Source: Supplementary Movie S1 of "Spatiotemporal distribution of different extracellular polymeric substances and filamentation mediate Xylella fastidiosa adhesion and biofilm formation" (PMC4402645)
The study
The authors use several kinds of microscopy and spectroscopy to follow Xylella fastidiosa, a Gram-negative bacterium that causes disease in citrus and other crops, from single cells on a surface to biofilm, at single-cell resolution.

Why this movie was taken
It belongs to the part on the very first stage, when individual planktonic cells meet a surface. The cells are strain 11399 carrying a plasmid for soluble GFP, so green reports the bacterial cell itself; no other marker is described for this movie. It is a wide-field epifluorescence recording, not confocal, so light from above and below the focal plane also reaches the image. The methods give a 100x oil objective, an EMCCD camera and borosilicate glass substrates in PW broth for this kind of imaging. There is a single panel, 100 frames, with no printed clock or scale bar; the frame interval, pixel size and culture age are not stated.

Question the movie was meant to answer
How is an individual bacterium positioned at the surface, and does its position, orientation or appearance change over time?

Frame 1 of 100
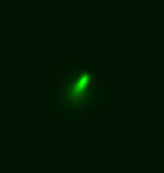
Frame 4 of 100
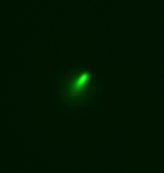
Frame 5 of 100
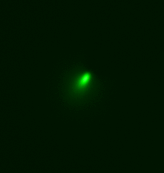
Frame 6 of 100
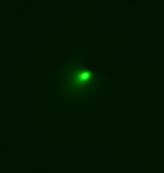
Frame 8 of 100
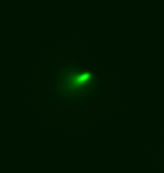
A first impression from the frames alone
One pole acts as a loose hinge, leaving the rod free to tip and swivel for the whole recording. Seen in frames: one end stays near one place, rarely straying more than about half a cell width. The GFP-filled body meanwhile changes from an almost full-length rod (16, 18, 40) to a compact spot (6, 51, 66) and back, with repeated heading reversals. From other work, type I and type IV pili cluster at one pole in this species. Inference: first attachment is a small, compliant polar contact with thermal motion of the body, not a broad adhesive patch or steady progress toward lying flat. Glass contact and the tether molecule are not shown, and this is one cell.

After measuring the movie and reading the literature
Bacterium rocks on one nearly fixed end
In one filmed Xylella cell, one end stays almost in place while the rest of the body tips up and down and swings from side to side, which the source paper already reports in general terms for this same movie.

What cannot be tested here comes first. The movie has no surface-sensitive channel, clock, pixel size, dead cell or mutant, and it shows one cell. Glass contact, thermal drive and the tether molecule are therefore inferences.

What is seen is clear. In 96 of 100 frames the sharp pole lies within half a cell width of its mean position; the far end does so in 10 of 100. The point that moves least lies at the pole edge, with a 95% interval of -1 to 2 px. Synthetic rods pivoting a quarter or half way along the body put that point at 6 or 12 px, so the test could have failed. The pole also stays sharp while the other end blurs and sharpens. Apparent length goes from 25 px at frame 16 to 7.5 px at frames 64-65 and back to 16.5 px at frame 80: the cell stands up and leans over again. Its heading turns back by more than 15 degrees eight times, with little net rotation.

Some measurements limit this. The pole wanders more than an ideal pivot in simulation (1.94 against 1.27 px rms), so it has some play or noise; its correlation with length is mostly projection. Heading is poorly defined when the cell is upright, which inflates the swivel. The S2 tracking control is a single blurred object.

A compliant polar attachment is the natural explanation, and the authors' confocal picture of another cell touching obliquely by its pole supports it. Thermal motion is the simplest driver: steps are uncorrelated, and standing up is no faster than leaning down. Neither excludes pilus pulling, known to raise Caulobacter cells, or weak flow.

The source paper already says this. It reports vertical attachment by the polar region and precession about the attached pole, citing this movie, and the legend says the cell rotates around its reversibly adhered pole. Polar pili appear in Supplementary Fig. S1; Supplementary Fig. S2 shows no motion data. Confined Brownian motion of attached bacteria is also known.

What remains is a small correction for this one cell: it rocks within an 86-degree fan and never completes a turn. A restrained hinge would do that, but so would chance: a free random walk gives as narrow a span in 5.6% of simulations, or 30% with half the step variance. I do not claim confinement.

Verdict: a real observation, already in the source paper.

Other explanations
1) Active pilus retraction tips the cell (about 15%). For: pili stand Caulobacter cells upright; this cell stayed upright about frames 51-73. Against: no faster standing than leaning, no stepping of the pole. Untested without a clock or mutants.
2) Weak flow, or several or torsionally stiff tethers, biases heading (about 15%; can coexist with thermal motion). For: span only 86 degrees; restoring correlation -0.34 just passes the 5% null limit of -0.33. Against: span p = 0.056, long-lag displacement p = 0.13, and p = 0.30 for the span if the step variance is halved. Not established.
3) Steady rotation or precession (under 5%). Against: no full turn, 8 reversals, net -44 degrees.
4) Pivot inside the body (under 3%): excluded by position of least scatter and synthetic controls.
5) Focus drift, stage drift or bleaching (under 3%): the pole stays sharp and in place while the far end moves, and length recovers at frame 80.
6) Held by EPS or debris rather than glass (about 10%): not excluded.

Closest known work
Nearest: PMC4402645 (opened, source): same cell, movie and claim of a reversible polar attachment with the body moving around it. Left over: one cell's numbers, and that it rocks rather than completing a turn.
PMC5491521 (opened): confined Brownian motion of glass-attached bacteria on reversible tethers; differs in being cocci with nanometre translational vibration.
PMC6581867 (opened): Caulobacter tilt angle followed over time, standing up by pilus retraction at one pole; differs in organism, flow and active drive.
PMC8651647 (opened): later Xylella patterning paper; the searched words gave no match, so it was not informative.

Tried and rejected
Spliced or repeated frames: none. Drift, focus and bleaching: rejected. Mid-body pivot: rejected with synthetic controls. Steady rotation: rejected. Fast standing with slow leaning as a sign of active pulling: not found, p = 0.26. Heading confinement as a finding: borderline, not claimed. Steady progress to upright: rejected, length falls to about 8 px then recovers to 16.5 px at frame 80. Whole-frame intensity in a check jumped from background quantisation; ring background in a check used instead.

